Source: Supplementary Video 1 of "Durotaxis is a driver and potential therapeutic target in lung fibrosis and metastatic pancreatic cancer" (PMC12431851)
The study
The authors ask whether differences in the stiffness of the surrounding matrix affect cell migration, and whether this matters in lung fibrosis and pancreatic cancer. They use engineered gels, cultured cells and mouse models.

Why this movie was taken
It belongs to the cell culture part, where single fibroblasts (lung fibroblasts in the matching figure; probably human, not stated for the movie) are followed by time-lapse on polyacrylamide hydrogels. The gels were made in a microfluidic gradient generator, with stiffness changing from 4 to 40 kPa over about 1 mm; uniform 25 kPa gels were the comparison. The file's caption gives no details, so the gradient gel is inferred from the text, and the direction of the gradient in the frame is not stated. Single panel, grey transmitted light, no fluorescent marker, no drug treatment mentioned. The methods give one image every 5 min for 24 h with a 10x objective, but the file has 87 frames and no printed clock or scale bar, so its real timing and scale are uncertain.

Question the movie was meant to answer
How do individual fibroblasts behave over time, in shape and movement, on this gel?

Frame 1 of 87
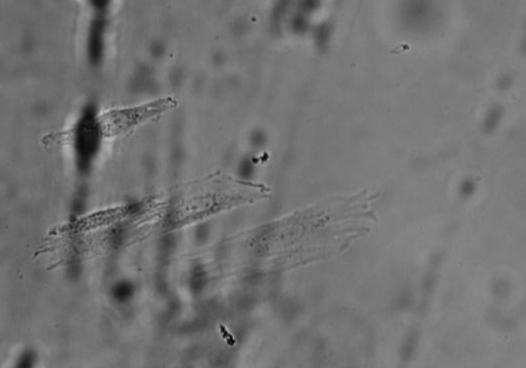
These are adherent fibroblasts, the cells that build and tension connective tissue, spread on a polyacrylamide gel. In fibroblasts generally, actin polymerisation pushes a thin lamellipodium forward, integrin adhesions grip the ligand on the gel, and myosin II pulls through actin stress fibres, so that traction advances the front and releases the rear. A stiff gel resists that pull, which typically reinforces adhesions and promotes spreading. If stiffness changes along the gel, as inferred here, the two ends of a long cell could meet different resistance, and the experiment asks whether that biases shape and movement.

The cells are already well attached and polarised, with at least four and probably five in view. The uppermost is a narrow spindle with a small, irregular tip, partly hidden by out-of-focus material. Below it lie probably three cells in a close group: a slender, densely granular one beside a flatter one, and ahead of them a third whose rear meets theirs through fine, parallel strands. The lowest cell is the most spread, so thin it barely contrasts with the gel around its oval nucleus and granular organelles, and its broad end splits into several points, probably anchored by adhesions. All the cells share nearly one axis, which could reflect the stiffness gradient, fine gel texture or neighbour contact. The blurred background streaks run nearly across that axis, so the cells are not simply following them; a single frame cannot show which end leads.

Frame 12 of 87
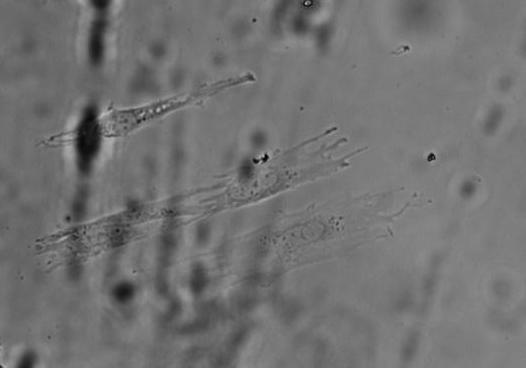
The fibroblasts now show a shared front: all three leading ends advance along the common axis, toward the side where the lowest cell had its broad, pointed edge. The uppermost cell mainly elongates. Its front creeps at first, then shoots out as a thin process in the last few frames, while its rear tip stays put. Actin-driven protrusion is therefore outpacing rear release, probably because the tail adhesions still hold.

The middle group is drawn out front to back. The leading cell carries its nucleus forward and replaces its blunt tip with several prongs, each perhaps testing the gel through new adhesions. Thin strands now bridge the widening gap to the two cells behind, where the slender cell's dense ridge has flattened along its flatter neighbour while their far end barely moves. The lowest cell's nucleus also advances, more modestly, behind a branching front.

The common direction fits durotaxis, but alignment or contact guidance could also produce it, since the gradient's direction is unknown.

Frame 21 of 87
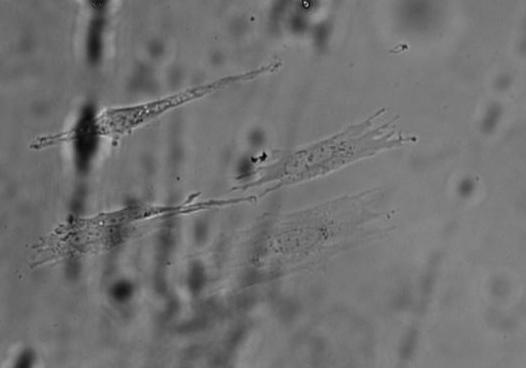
The middle group stretches and begins to part. The leading fibroblast keeps carrying its nucleus and pronged front forward while the cells behind keep their rear anchored. The slender follower meanwhile creeps forward over its flat neighbour, pushing out a granular front and a narrow process with a small dark tip that reaches for the leader, so this process is probably a protrusion as well as a remnant of contact. The strands between the cells thin, and by frame 21 most have parted, leaving a ragged tail on the leader and a short loose spur on the follower; only the dark-tipped process still comes close to the leader's tail. As the strands go, the follower's granular front jumps back. That abrupt loss and recoil suggest that stored tension overcame adhesions, probably cell-cell contacts or retraction fibres.

The uppermost cell lengthens its front process further, but its cell body and rear hold, so protrusion still has not become translocation.

The lowest cell breaks the shared pattern: it loses its branched tips, its front withdraws and, after a last small gain, its nucleus slips back. Its earlier advance was therefore not sustained. A shared directional cue may still exist, but protrusions evidently must be stabilised, probably by adhesion, before the body follows.

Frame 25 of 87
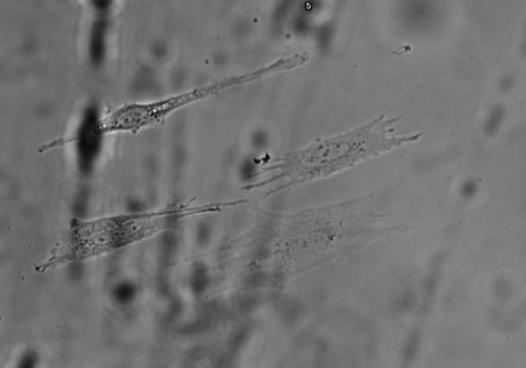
The uppermost fibroblast now begins to move its body. Its front process keeps creeping forward and ends in a slightly broader tip, while the wedge-shaped body rounds into a compact oval and shifts after it, drawing out a narrow tail whose tip lags. Myosin II is probably pulling the nucleus and cytoplasm toward firmer front adhesions.

The followers recoil rather than travel. The slender cell's dense, granular front slides further back over its flat neighbour, probably because it no longer pulls against the leader, although active contraction could do the same. Its thin process fluctuates without net gain, and a clear gap to the leader opens around frame 23. The frayed rear gathers to a single point, suggesting that some tail adhesions let go, and a flatter lobe spreads beneath the thin process. The leader's nucleus gains on its nearly stalled prongs, and trailing fibres still mark its sticky rear.

The lowest cell reverses its setback: new points extend and its nucleus moves forward again. Its retreat was therefore temporary, so this cell oscillates along the shared axis more than it travels.

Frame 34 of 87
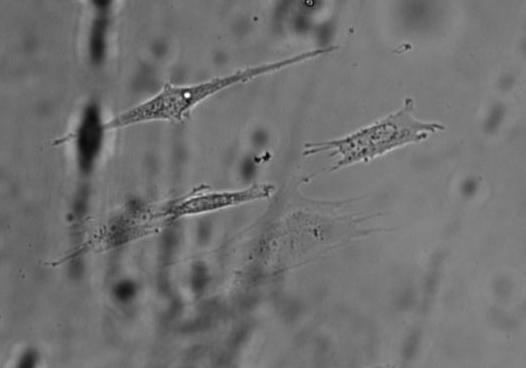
The slender follower's dense body now surges into its long front process. It first tightens into a compact ridge, jumps forward between frames 30 and 31, then glides on as a spindle with a thickened tip. That burst suggests actomyosin contraction pulling against a secure front as rear adhesions yield. The broad, granular sheet with its own pointed rear stays behind, too substantial for retraction fibres, which strengthens the reading of two overlapping cells; a nucleus and cytoplasm surging within one long cell is now less likely.

The uppermost fibroblast's tip, body and tail all advance, so its protrusion has become true translocation, with the tail lagging.

The leader shortens: its rear and nucleus gain on the front, and its several prongs resolve into two corners with an inward-curved edge between them, typical of tension between adhesions.

The lowest cell keeps fine front points, but its front draws back and its organelles slide backward, by roughly half a nuclear length, as its thin side margin, probably a lamella, reaches toward its neighbours. Spreading sideways thus goes with loss of ground along the axis. The others keep the shared heading, each at its own pace.

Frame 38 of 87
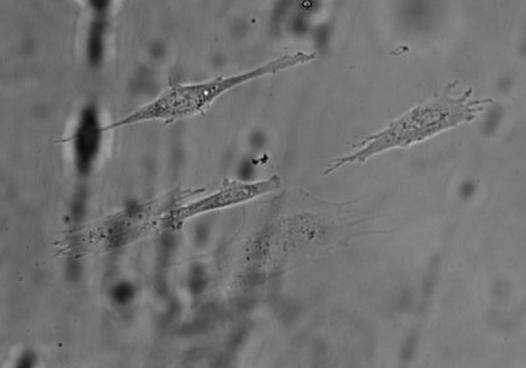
The fibroblasts are at different phases of the same cycle. The leader pairs contraction with renewed protrusion: its curved front edge breaks into ruffles, and it compacts around frame 36. It then flattens and lengthens as its front advances with short, curling processes. Its nucleus keeps pace while its several rear strands gather into one tapered tail, probably as some adhesions let go.

The uppermost fibroblast shows that front and body can move oppositely. Its tip holds, then slips back between frames 36 and 37 and ends broader and split, yet its body creeps forward and its tail thins against a nearly fixed end. Its front adhesions probably gave way partly under tension.

The follower's spindle slows and widens after its surge. The sheet behind it now has its own front prongs beside the spindle and a splayed rear, strengthening the case for two overlapping cells.

The lowest cell makes no net advance and keeps its curved side margin almost unchanged, so it is holding its spread shape under tension rather than extending further.

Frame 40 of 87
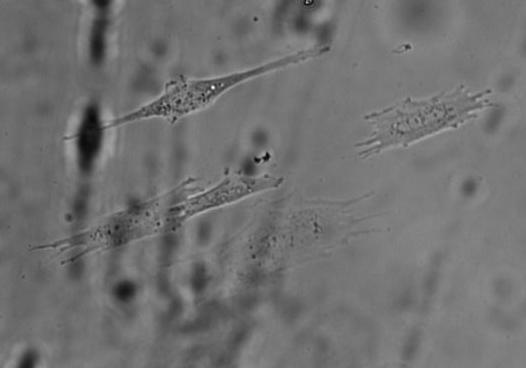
The leader releases its rear faster than it advances its front. Its tapered tail pulls in sharply, leaves a fine thread that has largely gone by frame 40, and becomes a broad end with several short spikes. The front and nucleus gain little, so the cell is now shorter and wider. Probably a few rear adhesions yielded and the stored tension was spent, while the remaining ones hold each spike.

The sheet behind the spindle does the opposite, sending two long processes backward, away from the shared heading, while its front prongs fluctuate. Active extension at that end favours a separate, perhaps bipolar cell, and shows that any directional cue does not suppress rear protrusion. The spindle flattens with little front gain, as if respreading after its surge.

The uppermost fibroblast's split tip retracts slightly, then shoots past its earlier position as one narrow process; its body and tail tip creep forward, so the earlier slip was temporary. The lowest cell's curved lamella gives way to straight points, with only slight nuclear advance.

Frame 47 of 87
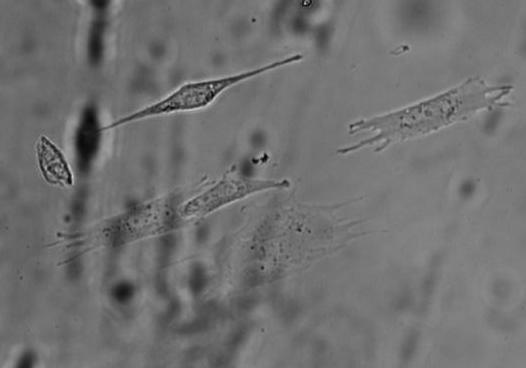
The uppermost fibroblast is now contracting from both ends. Its front gains slightly, holds until about frame 43, then withdraws in steps, while its tail end also shortens. The body advances slightly, loses its small side ruffles and becomes a compact spindle by frame 47. Probably actomyosin tension now exceeds grip at both ends; whether this precedes another advance, detachment or division cannot be told.

The leader does the reverse and re-elongates. It thrusts several processes backward by frame 42, partly withdraws them and extends them again, as its front and nucleus creep forward. Rear protrusion is therefore not peculiar to the sheet, whose own backward processes fluctuate without net gain. The spindle's rear becomes a distinct rounded edge, further supporting two overlapping cells. The lowest cell stays broad without frontal gain, and its organelles slip back a little.

A small, compact cell-like body is present at frame 47 only, lying across the common axis. With no track leading to it, it more probably drifted in with the medium than crawled there, and attachment cannot be judged from one frame.

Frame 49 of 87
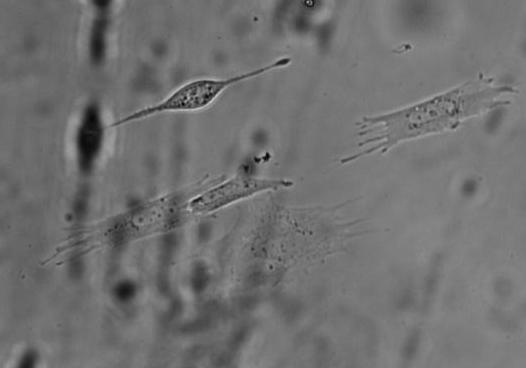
The uppermost fibroblast keeps contracting. Its front withdraws to a small knob on a thinning process and its tail tip also pulls in, while the body hardly moves and gathers into a thicker, sharply bounded oval. Cytoplasm is probably being drawn in as cortical tension exceeds adhesion at both ends. Early rounding for division remains possible, but no chromosomes or cleavage are visible.

The spindle's rear edge moves forward and thickens while its front holds, so its rear is probably being pulled up under tension. The sheet behind it shows its own oval, nucleus-like region with dark spots, further strengthening the two-cell reading. Its rear processes shorten and then extend again.

The leader's forked rear becomes a comb of nearly parallel spikes, probably where membrane drew back between separate adhesions, with little frontal gain. The lowest cell makes no clear advance.

The compact body is gone by frame 48, which confirms that it was loose and drifting rather than a migrating cell.

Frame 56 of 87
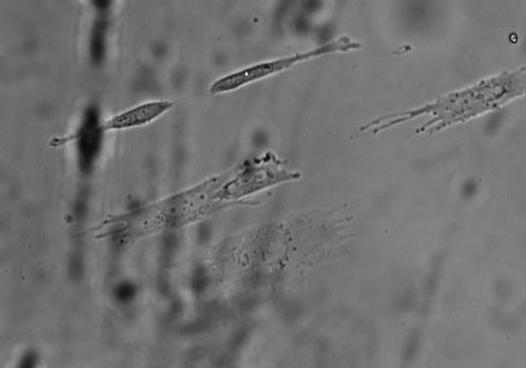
The uppermost fibroblast divides, so its two-ended contraction was mitotic rounding, though incomplete: long, thin processes persist at both ends. A furrow pinches the oval into two similar lobes by frame 50, presumably through an actomyosin ring. A narrow bridge then holds the daughters together until frame 55, and by frame 56 they are well apart, joined at most by a faint thread. Abscission itself is not resolved, but the sudden gap suggests their opposing traction stretched or broke the bridge.

The division follows the mother's long axis, and each daughter re-extends along the process on its own side. In other cultured cells, daughters respread along retraction fibres into the mother's old footprint (PMC7614879), and retained adhesions probably guide these two likewise. The rear daughter therefore moves against the shared heading, so division geometry may briefly outweigh any directional cue.

The leader's nucleus advances and its front leaves view; its rear spikes shorten, then long processes reappear backward. The sheet's rear and nucleus move forward beneath or beside the flattening, nearly stalled spindle, as if its rear adhesions have released. The lowest cell's front makes no net gain, and its side margin straightens and draws away from the pair around frames 51 to 52.

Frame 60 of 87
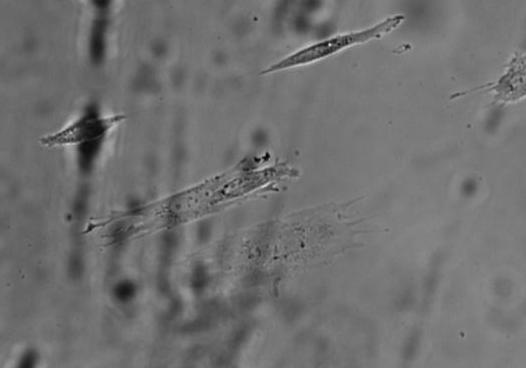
The daughters now migrate apart as independent cells, confirming that division is functionally complete: the faint residual thread fades and the gap widens steadily. The front daughter resumes the mother's heading and advances in alternating steps. Its front process thrusts ahead by frame 58, its rear catches up by frame 59, and its rounded rear tapers, as protrusion and contraction couple again.

The rear daughter moves the opposite way, but mainly by withdrawing its inner end. Its outer tip gains slightly, then holds, as cytoplasm fills and broadens that process, so the cell shortens. Its reversal has outlasted separation, probably because polarity is inherited from division and reinforced by mutual repulsion or retained adhesions; it is not yet evidence against a stiffness cue.

The leader pulls in its rear, reduces its spikes to one main thread and largely leaves view. The spindle and sheet stall, with fluctuating processes at both ends. The lowest cell's nucleus creeps forward, mostly between frames 59 and 60, behind fine front points.

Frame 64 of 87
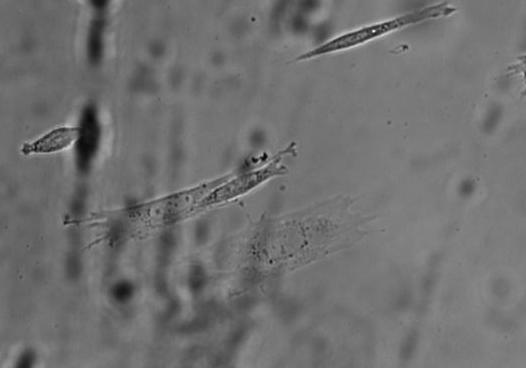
The two daughters now both translocate, in opposite directions. The front daughter shifts from alternating steps to nearly continuous gliding: its tip, nucleus and tapered tail all advance, with the tip gaining slightly more, so protrusion, traction and rear release are well matched. The rear daughter no longer just shortens. Its inner end withdraws further by frame 61, then its outer tip pushes on behind small ruffles and its body follows. Its reversal has thus become real migration, though repulsion from its sister cannot explain much at this distance. Its tip ends only slightly beyond the furthest point that the mother's tail had occupied, so it may still be following old adhesions or matrix left along that track; inherited polarity is another possibility.

The sheet also turns rearward: its spotted, nucleus-like region slides back while its splayed rear processes fluctuate, then one lengthens by frame 64. The spindle beside it tightens into a sharp taper without advancing, so the two cells separate more clearly, although a new front prong's owner is uncertain.

The leader throws out one long rear process, retracts it into spikes and almost leaves view. The lowest cell makes no net frontal advance. Heading is now mixed, which weakens any single dominating cue.

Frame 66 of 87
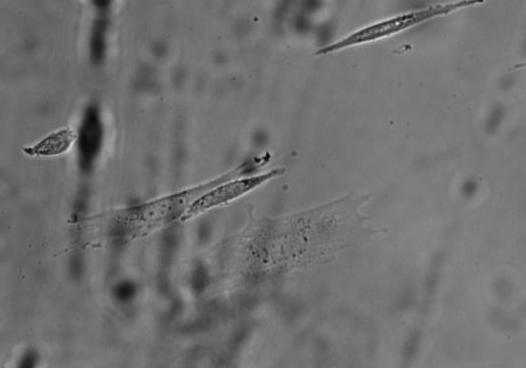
The spindle and the sheet come apart at their front ends, which settles who owned the new front prong. That upper prong withdraws, mostly by frame 66, back along the sheet's narrow front process, while the spindle keeps its own front as a single tapered tip and a gap opens between them. This is strong support for two cells. With its front released, the sheet shifts slightly rearward, its spotted region sliding back as a fine beaded thread reaches further behind. The spindle holds its tip but lengthens rearward, so it too is not advancing; renewed rear adhesion is probable.

The front daughter keeps gliding, and its thin tail shortens into a blunter end. The rear daughter briefly gathers its cytoplasm toward its inner end at frame 65, leaving a thin outer process, then refills it by frame 66 without net gain, so its migration is again intermittent.

The lowest cell stays put but its front edge curves inward between points, suggesting tension between adhesions. The leader leaves only a rear thread in view.

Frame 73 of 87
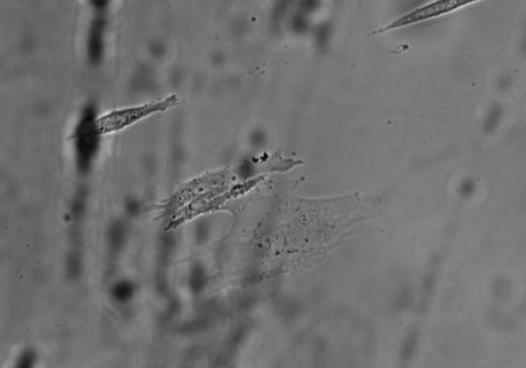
The rear daughter abandons its reversed heading and rejoins the shared direction, so its backward migration was temporary. Until frame 69 it stays compact; by frame 71 a broad, ruffled process has shot forward from its inner end while the old outer tip holds, then that tip releases and the body follows. Its front and rear have swapped roles.

The sheet also turns forward, by a collapse rather than a crawl. Between frames 70 and 71 its long rear processes vanish and its flat body is gathered against the spindle; the front daughter moves no more than usual in that interval, so this is a real contraction, not a gap in recording. By frame 72 the pair is short and blunt-ended while the front holds. Rear adhesions probably yielded together to actomyosin tension. By frame 73 the pair flattens, a new front process emerges and fine rear strands reappear. A flat, spotted region still lies beside a dense ridge, favouring overlap over fusion.

The front daughter advances steadily, then slows. The lowest cell's front stays put while its curved margin nears the pair. This recovered common heading again fits durotaxis, but also contact guidance.

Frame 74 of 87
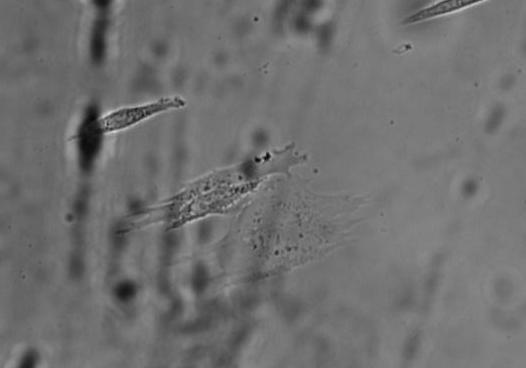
The overlapping pair respreads at both ends after its contraction, so shortening and extension alternate here without committing the pair to travel. In this one interval its narrow front taper widens into a thin lobe with several small prongs, while the short rear strands become two long processes reaching backward. Actin-driven protrusion probably resumed once the contractile tension was spent, although some rear strands may be membrane drawn out from remaining adhesions. The dense ridge flattens into the granular body, so the border between the two cells is harder to follow; that probably reflects thinning and overlap rather than fusion.

The front daughter's long tail pulls sharply forward, a rapid rear release after its slowdown. The rear daughter keeps its recovered heading with only a small advance, its tip becoming blunter.

The lowest cell's front corner draws back and its sharply curved edge softens, probably because an anchoring adhesion yielded. Shared polarity thus persists alongside rearward protrusion and local frontal loss.

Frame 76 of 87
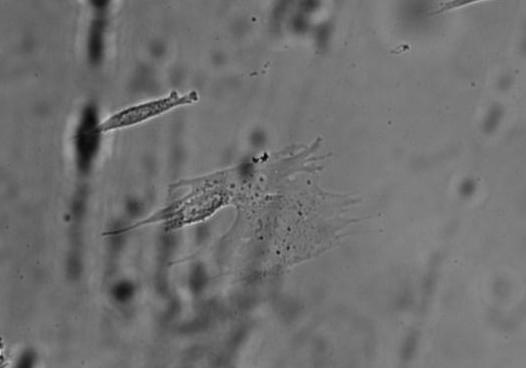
The overlapping pair now redistributes: the flat cell spreads forward while the dense, compact cell body stays behind. The flat cell's narrow front lobe passes through short-lived curled prongs at frame 75 and ends as several straight points further ahead. Its spotted, nucleus-like region comes to lie well forward of the dense body, and a thin rear corner now shows beside it. The dense body shortens at its front, while its two rear processes give way to one longer backward taper. This supports overlap rather than fusion, although cytoplasm moving within one long cell is not excluded.

Arp2/3-driven spreading probably widens the lobe, with adhesions then holding the points, while the dense cell's taper may be a protrusion or tension-drawn membrane.

The rear daughter's tip thrusts forward by frame 75, then holds and becomes knobbed as its body follows. The front daughter's tail advances steadily. The lowest cell's front gains little; its granular region now meets the flat cell along a short, broken edge, so their shared border is only partly resolved.

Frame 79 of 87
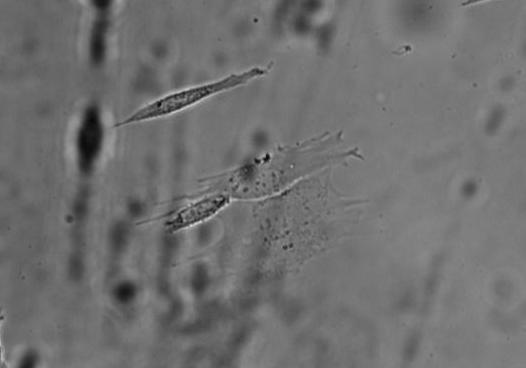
The rear daughter now translocates steadily instead of in thrusts. Its knobbed front gives way to a broader, ruffled process that gains in every interval, its nucleus follows, and its tail comes free of the spot it had occupied since frame 76. The front gains more than the rear, so the cell lengthens, probably because new front adhesions hold while the tail still drags.

The overlapping pair separates more clearly. The dense cell tightens into a compact rod and steadily withdraws its rear taper, probably under actomyosin tension; early mitotic rounding is possible but unproven. The flat cell keeps its spotted, nucleus-like region beside it, pushes two pronged tips forward and trails fine rear strands.

A sharp curved edge, probably under tension, appears by frame 77 and lengthens, dividing the flat cell from the lowest cell, so the two touch but keep separate margins. The lowest cell's front makes no clear net gain, while the front daughter's tail keeps moving out of view. The common heading persists, but travel still differs greatly between cells.

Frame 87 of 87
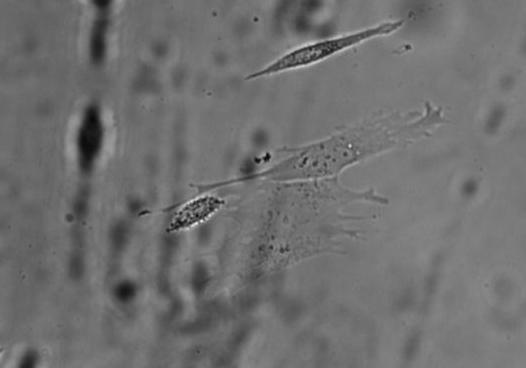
The rear daughter now glides with front and rear matched. Its tip and tail advance by similar amounts, nearly its own length in eight frames, its nucleus stays midway, and only a faint trailing thread briefly marks its path at frame 86, so adhesion turnover probably keeps pace with traction.

The flat cell also translocates. Its oval nucleus, with probable nucleoli, moves forward behind a changing pronged front, while its broad rear pulls off the dense cell around frames 82 to 84 and narrows into a long tail. That tail then protrudes backward again: a fork appears by frame 85, and by frame 86 a thin process reaches back past the dense cell, so rearward extension persists even during forward travel. Their divergence finally establishes two cells. The black granules beside it stay fixed as it leaves, so they were probably debris.

The dense cell stays put, shortening into a granular oval with a bumpy rim. No division furrow appears; mitotic rounding, blebbing or death remain possible. The lowest cell strengthens some front points, but its body stays anchored.

Overall, these fibroblasts favour one direction but travel intermittently, interrupted by pauses, division and reversal. This fits durotaxis, but without the gradient's direction or a uniform-gel comparison it cannot demonstrate it.

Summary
Fibroblasts crawl by coupling actin-driven protrusion to integrin adhesion, myosin traction and rear release; here these steps often fall out of phase. Times are frame numbers, because the real interval is uncertain. By frame 12, three fronts advance along one axis. The leader parts from two overlapping followers by about frame 23 and has almost left view by frame 64. As the links part (20–25), the slender follower's body recoils, then surges forward between frames 30 and 31. The uppermost cell first stretches its front process, then moves its body from about frame 23. From frame 40 to 49 it contracts from both ends, then divides: a furrow shows by frame 50 and the daughters are well apart by frame 56. The front daughter keeps the shared heading; the rear one goes backward, then swaps front and rear around frames 69–73 and glides forward to the end. The flat follower collapses its long rear between frames 70 and 71, respreads, and pulls clear around frames 82–84, leaving a compact, granular neighbour. The lowest, broadly spread cell keeps protruding, but its organelles swing forward and back without net advance. The molecular steps are inferred from other work, since nothing is labelled.

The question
The movie answers it partly. It clearly shows elongated, polarised fibroblasts moving intermittently, mostly in one direction: shared advance (frames 1–12), continued by the upper and leading cells but not the lowest (12–34), delayed body movement (23–34), division (49–56), reversal and recovery (60–73) and smooth gliding (79–87). The shape differs between cells and over time, from slender spindles to thin, multi-pointed sheets, and travel differs equally: some cells leave view while the lowest goes nowhere. Human lung fibroblasts do move up stiffness gradients in other work (PMC9870082), and the preferred heading fits that, but contact guidance by fine gel texture, chance among a few, perhaps related, cells, or other cues fit too. The only visible streaks, out of focus, run nearly across the cells' axis, so the cells do not follow those. The gradient's direction, local stiffness and a uniform-gel comparison are missing, so it cannot say whether stiffness steers these cells.

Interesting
1. The rear daughter migrates backward after division, then recovers the common heading (frames 56–73). It goes only slightly beyond where its mother's tail had been, so it may be re-occupying her footprint, as daughters do along retraction fibres in other cells (PMC7614879), before an external cue, or chance, restores the heading. The reversal is certain, its cause is not. Test: track many sister pairs on gradient and uniform gels, with an adhesion marker and a centrosome or Rac reporter.

2. Axis and direction seem separable: the reversed daughter and the backward processes of the flat cell (frames 40, 60–64, 85–87) keep nearly the same line. One cue might set the axis and another the heading. My confidence is moderate to low, with few cells and possible inherited alignment. Test: map gel texture and ligand, and rotate the stiffness gradient relative to any texture.

3. The lowest cell stays spread and oscillates in place while slender cells travel, although the flat cell also moves late (79–87). Strong adhesion may limit rear release; local stiffness, age or senescence could also explain it. The contrast is clear, the mechanism speculative. Test: combine traction force and paxillin imaging with local stiffness mapping and a senescence stain, then reduce myosin activity mildly.

